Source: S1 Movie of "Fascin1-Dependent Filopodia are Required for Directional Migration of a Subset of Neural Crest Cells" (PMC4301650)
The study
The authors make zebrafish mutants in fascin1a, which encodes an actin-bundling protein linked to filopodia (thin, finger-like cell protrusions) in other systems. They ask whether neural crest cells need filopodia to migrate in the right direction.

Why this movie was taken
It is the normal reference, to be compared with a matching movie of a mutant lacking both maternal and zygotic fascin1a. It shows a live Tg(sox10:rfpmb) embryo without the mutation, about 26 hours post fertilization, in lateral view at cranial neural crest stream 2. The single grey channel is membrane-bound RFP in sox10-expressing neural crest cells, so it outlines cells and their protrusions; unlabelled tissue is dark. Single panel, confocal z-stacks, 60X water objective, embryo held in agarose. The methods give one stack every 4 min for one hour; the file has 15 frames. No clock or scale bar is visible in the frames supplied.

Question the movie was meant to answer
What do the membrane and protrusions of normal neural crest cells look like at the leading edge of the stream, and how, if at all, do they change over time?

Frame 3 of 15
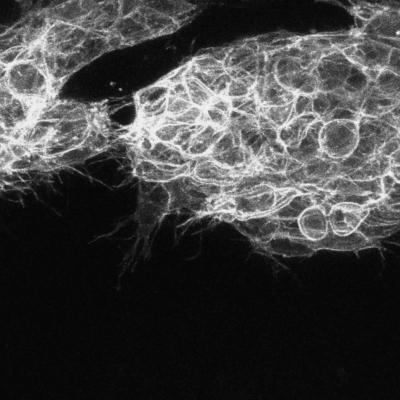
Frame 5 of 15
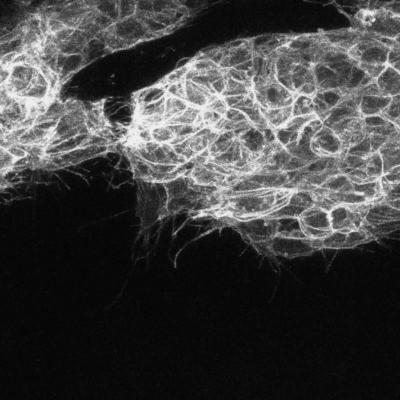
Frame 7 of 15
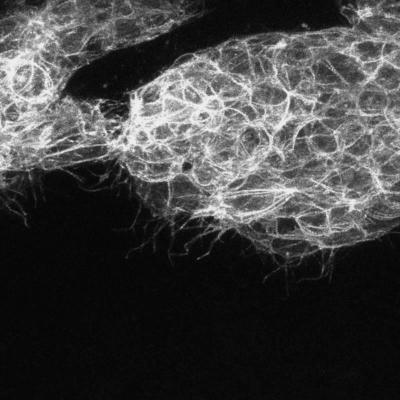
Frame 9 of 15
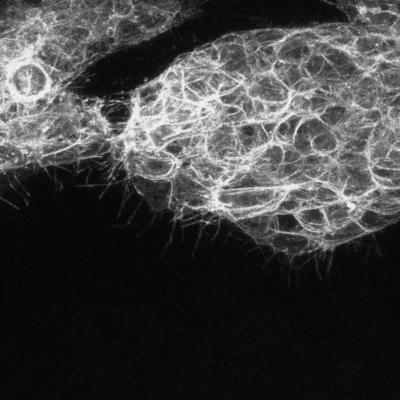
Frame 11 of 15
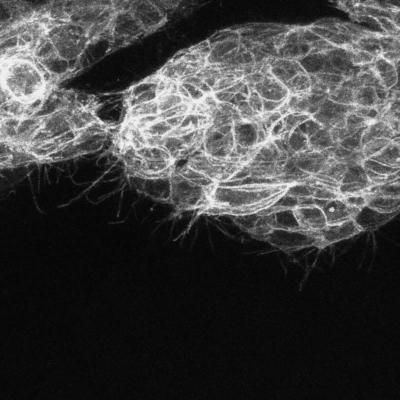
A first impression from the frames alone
Interior cells carry fan-like and parallel membrane lines that could be hidden filopodia. Seen: radiating lines cross a deep cell in frames 5-8, fine roughly parallel lines stand near the smooth margin around frames 4-7, and comb-like curved lines appear deeper at frame 15. Inference: follower cells may lay filopodia or folds over neighbours, so filopodia may not be confined to the free edge but only be visible there. If so, loss of Fascin1a could affect contact within the stream as well as the front. Folds, retraction fibres or overlapping borders could look the same.

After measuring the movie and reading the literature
Fine lines inside crest stream: identity unresolved
Fan-like and parallel membrane lines cross cells inside a normal zebrafish neural crest stream and were scored in 13 of 24 normal image tiles but 0 of 24 from one mutant embryo, yet a single-colour flattened movie cannot show whether they are filopodia, folds or overlapping cell borders.

The test that would settle this, mosaic labelling of single inner cells or access to the z-stack, cannot be run on these files. What the lines are is therefore untested.

That they exist is clear. All three examples are present: a fan across one apparent cell in frames 5-8, near-parallel lines by the smooth margin in frames 4-8, and a comb at frame 15. Saturation, drift and repeated frames do not explain them. 'Deep' cannot be judged in a flat image.

The label marks every crest cell, and the movie appears to be a flattened stack (inference from z-stacks in the Methods and the projection named for S10 Fig). A border, fold and filopodium then look alike. Persistence does not separate them: weak and strong lines alike match only at chance after four frames.

The mutant gives two answers. Automatic interior measures hardly differ (ridge 67.3 and 63.3, free ends 7.53 and 7.63), but they respond poorly to artificial fans. Scoring shuffled tiles before opening the key gave grouped lines in 13 of 24 normal and 0 of 24 mutant tiles; the second batch was noise-matched, and 4 of 6 fans drawn into mutant tiles were found. Looser scoring gave 19 and 4 of 24, and fans are visible in parts of the mutant, so they are not absent. This is one embryo per genotype, tiles are not independent, and I had seen both movies. The paper calls mutant cells flatter, which could reduce overlapping borders without any change in inner filopodia.

S10 Fig adds a hint: spiky F-actin over a control stream, but the reporter is not crest-specific and yolk-cell actin is present. In the movie a bright cell beside a dimmer, more ventral one sends out filopodia, but into open space.

My best account is a mixture, overlapping borders and folds plus some true short protrusions or retraction fibres (about 0.7). The paper counted filopodia at the leading edge and says protrusions predominate at leading edges and sides; the passages I read do not treat the interior. Filopodial contacts within chick chains and follower protrusions in zebrafish trunk crest are known, and mosaic labelling has been advised because whole-population labels hide fine protrusions. What remains new is the packed cranial stream and a possible mutant difference, seen in one embryo pair and needing more embryos and mosaics.

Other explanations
(a) Nearly all lines are fascin1a-dependent inner filopodia: about 0.05. For: 13/24 against 0/24 tiles. Against: residual mutant fans, unchanged automatic measures, many lines joining cell corners. (b) All are borders, folds or stacked cells: about 0.25. For: apparent projection, and mutant cells are flatter so fewer overlaps would be expected too. Against: some lines seem to end inside an apparent cell outline, though an outline at another depth could do this. (c) Retraction fibres after division explain individual fans: about 0.15, overlapping with the mixture. For: a round cell at (340,138) in frame 3 is two at frame 4. Against: the frame 5-8 fan lies about 100 px away. (d) Noise, saturation, repeated frames: under 0.03. (e) Differences between normal and mutant tiles come from embryo, angle, depth or scorer expectation rather than genotype: about 0.5, untestable with 1 embryo each; this is separate from identity.

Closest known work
Nearest: PMC3367809 (opened in passages) says chick crest cells within chains extend and retract filopodia in short-lived contacts, and that trailing cells tend to have only a few protrusions. Same idea; loose chick chains and a model citing earlier imaging. PMC4893160 (opened in passages): zebrafish trunk follower protrusions measured (24 cells, 308 protrusions), collapsing on contact; trunk, not packed cranial stream. PMC2818709 (opened in passages): whole-population labels may hide fine protrusions, mosaic membrane-GFP recommended. PMC3877381 (opened in passages): Xenopus cranial crest protrusions; no interior fans in passages read. PMC7604621, PMC5818004: abstract openings only. Left as new: fan-like lines within packed zebrafish stream 2 and their possible scarcity in one fascin1a mutant embryo.

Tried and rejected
First ridge script failed. The second counted noise as edge filopodia, giving an inverted edge control; rejected. A fixed-threshold edge count recovered the known mutant deficit, 23.9±4.5 to 14.7±3.9 crossings per 1000 px, and 26.0 in normal with added noise. Automatic interior measures failed their sensitivity test: 40 drawn fans moved mutant ridge density only 63.1 to 64.5 and free ends 7.54 to 8.21; the parallel-group score rose 0.10 to 0.47 in the mutant, but 20 fans gave 0.16 to 0.16 in normal. Their near equality is therefore inconclusive. My earlier statement that the mutant interior looks alike rested on these and on selected views; masked tile counts went against it, so I withdrew it and the case that inner lines persist without fascin1a. Frame-to-frame persistence rejected as a discriminator.

